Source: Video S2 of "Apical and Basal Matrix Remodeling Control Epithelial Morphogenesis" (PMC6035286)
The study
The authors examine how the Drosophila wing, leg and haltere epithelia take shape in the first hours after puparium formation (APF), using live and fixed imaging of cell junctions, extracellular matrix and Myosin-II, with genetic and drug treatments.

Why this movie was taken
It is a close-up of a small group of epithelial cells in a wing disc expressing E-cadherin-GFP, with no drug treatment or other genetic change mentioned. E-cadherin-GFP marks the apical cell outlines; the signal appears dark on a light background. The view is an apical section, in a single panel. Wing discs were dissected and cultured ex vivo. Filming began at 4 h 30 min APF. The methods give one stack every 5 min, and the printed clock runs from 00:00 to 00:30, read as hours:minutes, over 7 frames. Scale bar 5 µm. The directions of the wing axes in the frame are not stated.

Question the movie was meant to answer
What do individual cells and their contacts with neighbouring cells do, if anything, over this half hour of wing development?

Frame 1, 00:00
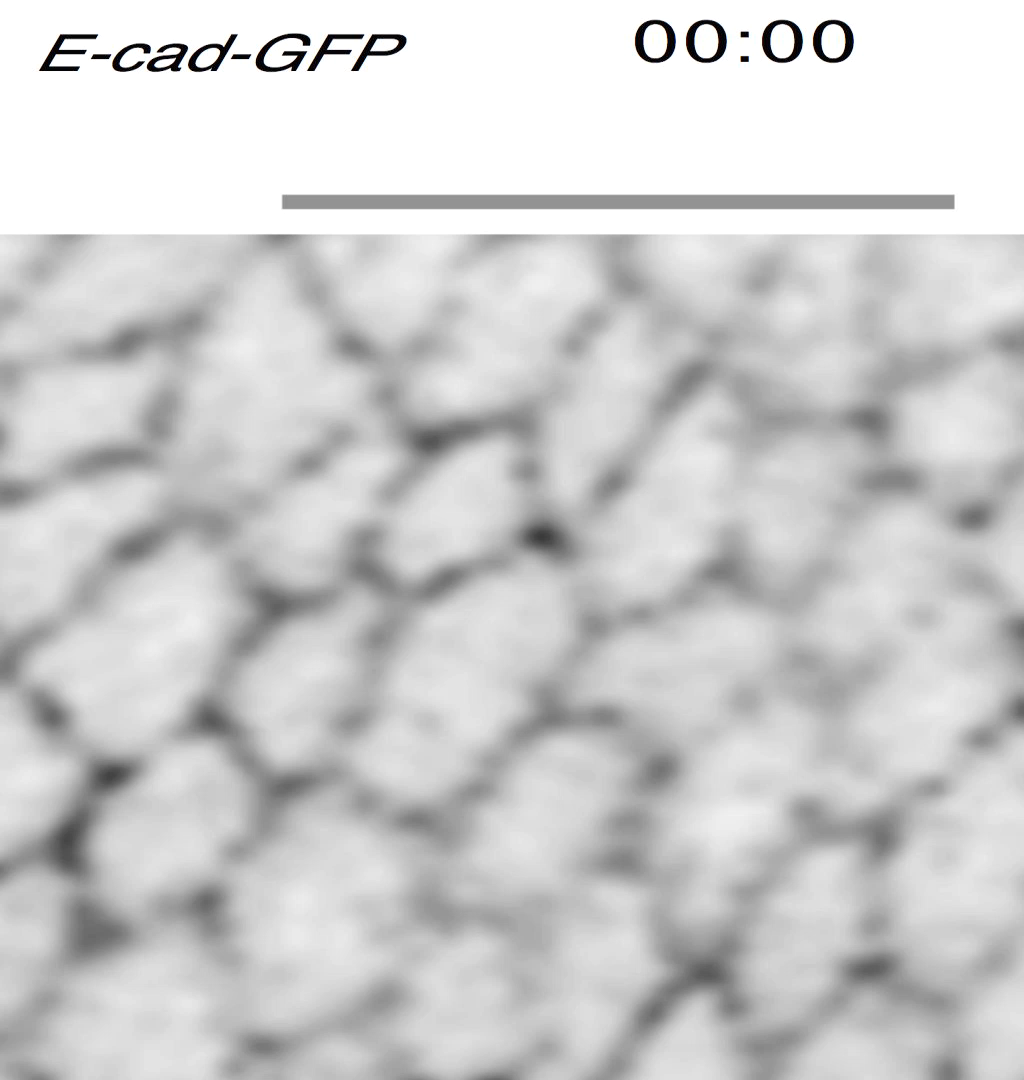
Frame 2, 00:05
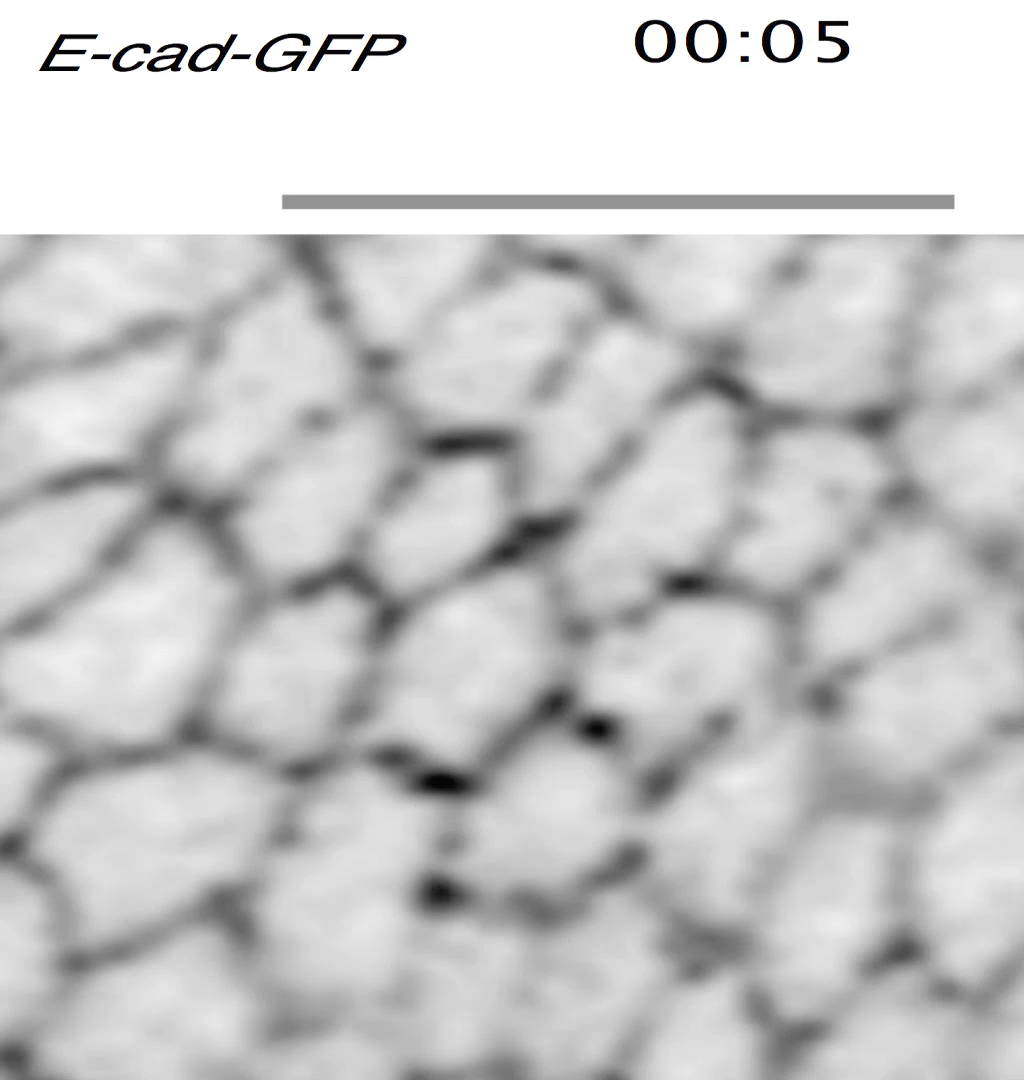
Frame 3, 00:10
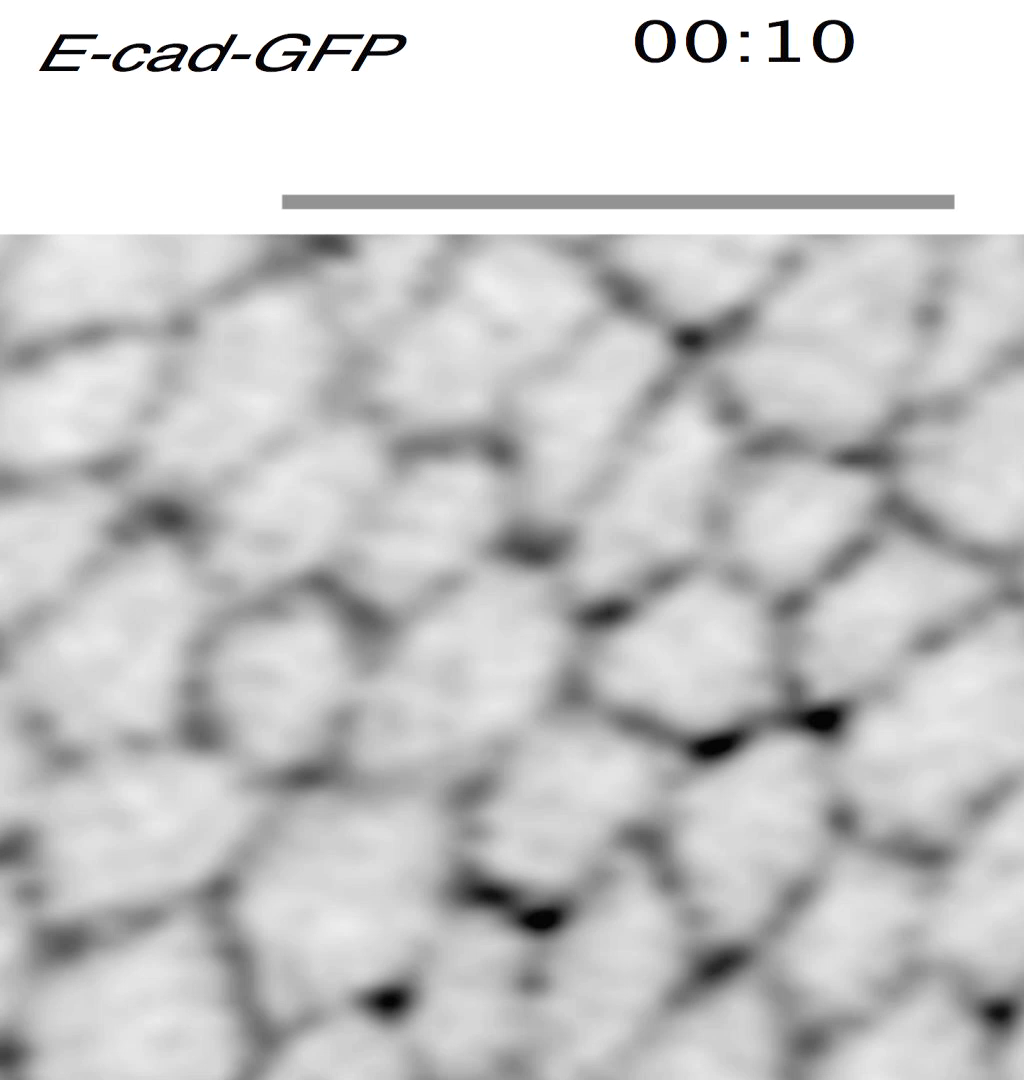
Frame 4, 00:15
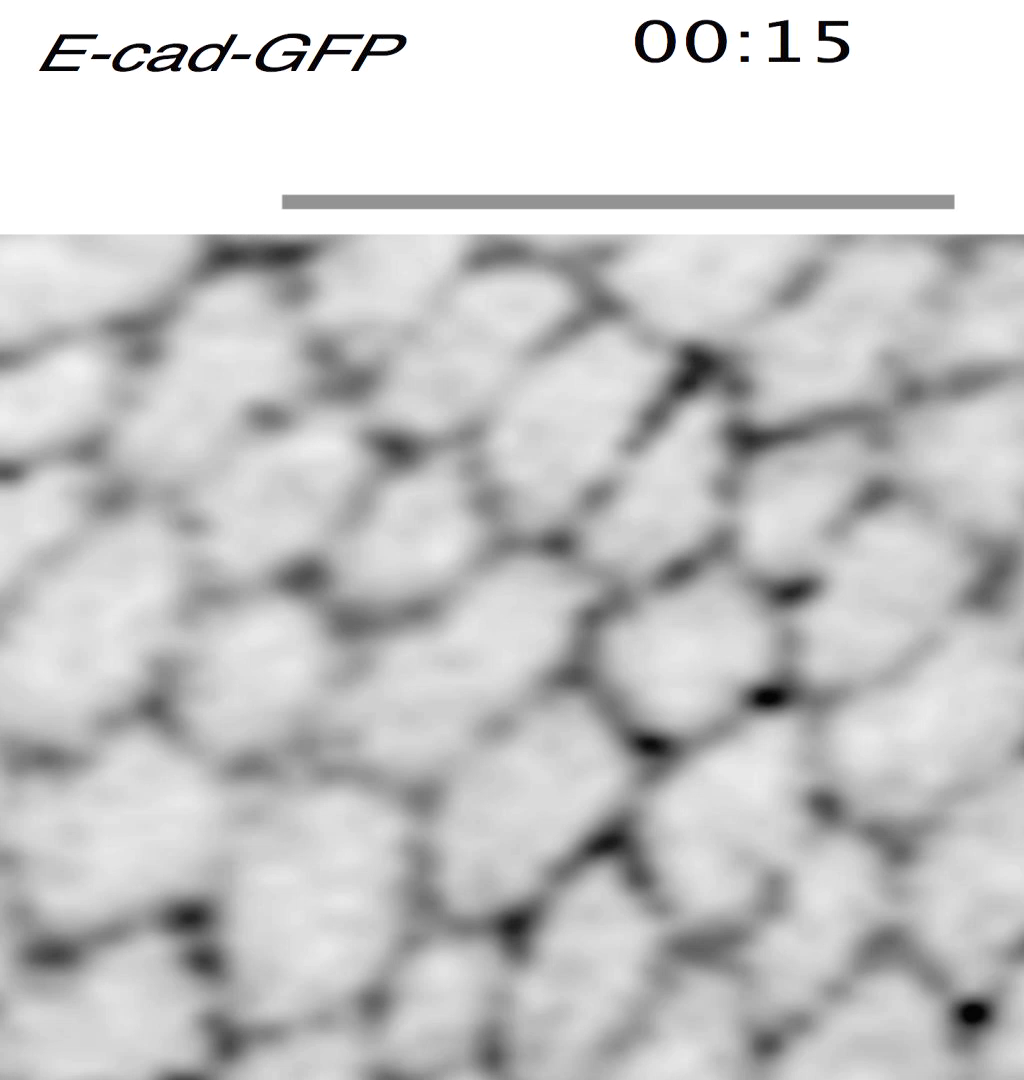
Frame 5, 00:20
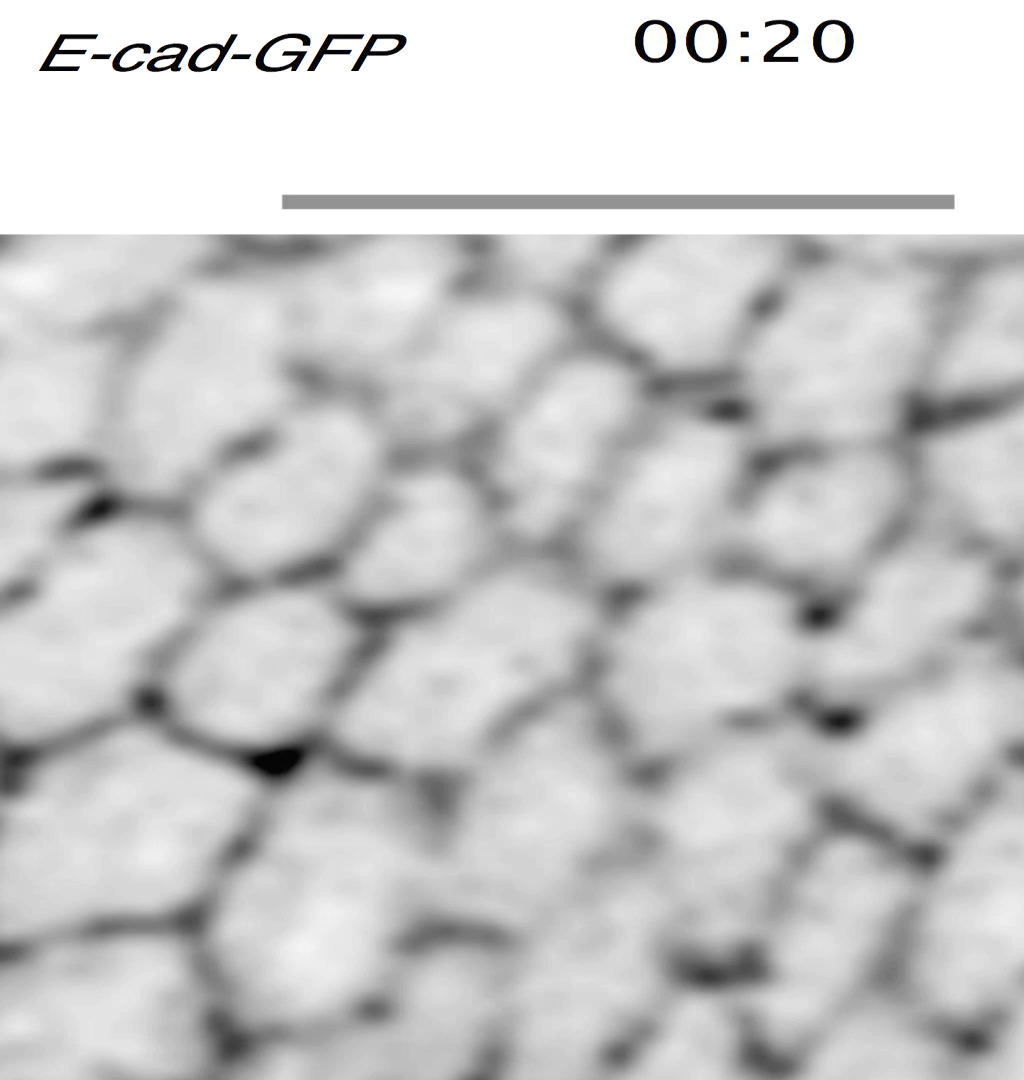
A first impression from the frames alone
A four-way vertex resolves into a lasting contact that grows in steps, a near-complete neighbour exchange without drug treatment. Seen: four cells meet at one E-cadherin-rich vertex at 00:00. It briefly looks like a band (00:05), compacts again (00:10), becomes a contact of about 0.4 µm that holds from 00:15 to 00:25, then nearly doubles to about 0.8 µm at 00:30 while the side cells move from about 1.7 to 2.3 µm apart. Known: four-way vertices are intermediates of neighbour exchange. Inference: the vertex lingers for at least 10 min and the new contact pauses for another 10 min before extending, so resolution rather than collapse may limit the rate here. The collapse phase is not in the movie, and section shifts could blur the pause.

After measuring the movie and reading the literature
The paper's own neighbour exchange, steps not shown
Four wing cells that meet near a point open a lasting new contact over half an hour, which is the cell rearrangement the movie was published to show, and the apparent pauses in this single event are too close to the blur and the 5-minute sampling to be relied on.

The tests that would decide the timing claim cannot be run here: the file has one plane, one stack every 5 minutes, one tracked exchange and no collapse phase.

When a tissue narrows and lengthens, four cells can swap neighbours: one contact shrinks to a point and another opens at right angles. The observation describes the second half of one such swap in a prepupal wing and adds that the new contact grows in steps.

The swap is real in the 1 group counted. Four cells meet at a dark spot at 00:00; by 00:30 the upper and lower cells share a clear contact. Segmentation gives 1, 3, 4, 50, 50, 47 and 96 pixels, and side-cell distance rises from 211 to 302 pixels. Moving the seeds changes nothing; at the heaviest smoothing the frame 6 contact is lost.

The steps are not shown. Junctions are 31-38 pixels wide, and simulated contacts of 45-60 pixels usually read as 3-5, so the three early zeros mean only that any contact was short. At 00:05 the spot is 108 by 40 pixels, lying between the upper and lower cells. Simulated spots reach that shape only with a contact of roughly 80 pixels, so the contact was probably open already, which undercuts a 10-minute vertex. All seven control contacts wander by 8-26 pixels about their trends, while steady growth leaves 15 for the new contact, and the side cells separate almost steadily.

Some measurements go the other way. A step model fits better than a line, steady growth rarely made the exact pattern, and the last jump exceeds six of seven control maxima. Both model tests were framed after seeing the data. A true pause therefore remains possible. Whether resolution limits the rate is untested, since the collapse was not filmed and no force or Myosin-II was measured.

Micrometre values are doubtful: by the printed bar the four cells cover 1.1-3.1 square micrometres, against about 8 in the paper.

The paper already reports the event. The video is titled T1 resolution, Fig 3D colours these cells, and Fig S2A gives the share of T1s. I found no time course. In the embryo, pulsed growth was measured and long-lived vertices are cited; slow exchange as a brake has been modelled. What is left as new is an unproven timing for one exchange.

Verdict: a published T1, correctly seen; stepwise kinetics not demonstrated. Dense full stacks over many exchanges would settle it.

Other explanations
1. Genuine pause-and-go extension. For: three near-equal lengths and a jump, better likelihood; pulsed growth is known in the embryo. Against: model chosen after the fact; one event; C-M separation nearly steady; embryo period of about 126 s is below this sampling. About 0.3.
2. A short G-O contact was already open by 00:05, so no 10-min four-way vertex. For: spot shape and detection floor. Against: spot in frame 3 is more compact, which could be reclosure or a plane change. About 0.55; compatible with the best explanation and with rival 1.
3. Focus artefact with no exchange. For: frame 1 dimmer; stacks 1-2 µm apart. Against: lasting contact in frames 4-7 and separating side cells. About 0.03.
4. The contact closes again after 00:30. Not testable; about 0.05.

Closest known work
Nearest: PMC6035286 (source, opened): same cells, same event, named T1; no time course found. Nearest for kinetics: PMC4775222 (passages read): embryo germband; new contacts grow in pulses of about 126 s (110 edges), 0.5-0.7 µm/min; differs in tissue and sampling.
PMC11500814 (passages read): model of stalled fourfold vertices, citing persistence of 15-40 min in the fly embryo.
PMC8211246 (passages read): T1 delay can set tissue response; short edges cannot be told from many-fold vertices at microscope resolution.
PMC6894751 (passages read): T1 resolution about 1 min slower in sdk mutants.
PMC11496784 and PMC11637009, passages read: later pupal wing junction reconnection; rearrangements during disc eversion. No timing of a single early-prepupal T1 seen in either.
Left as new: only a rough, unproven timing for 1 exchange in this tissue.

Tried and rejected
Unseeded watershed: split cells, replaced. Whole-frame drift: small, inconsistent shifts; frame-to-frame correlation 0.44-0.60, so cells were followed by hand. Spot shape in frames 5-6: spot too weak. Sideways-stretch correction of contact length: no change, because the contact is nearly horizontal. Seed jitter: no change, but it tests seeds only, not blur or plane. The floor simulation under-reads real contacts and sometimes mis-assigns C-M contacts, so it is a rough guide. Timing from Videos S3 and S4: not attempted as tracking.

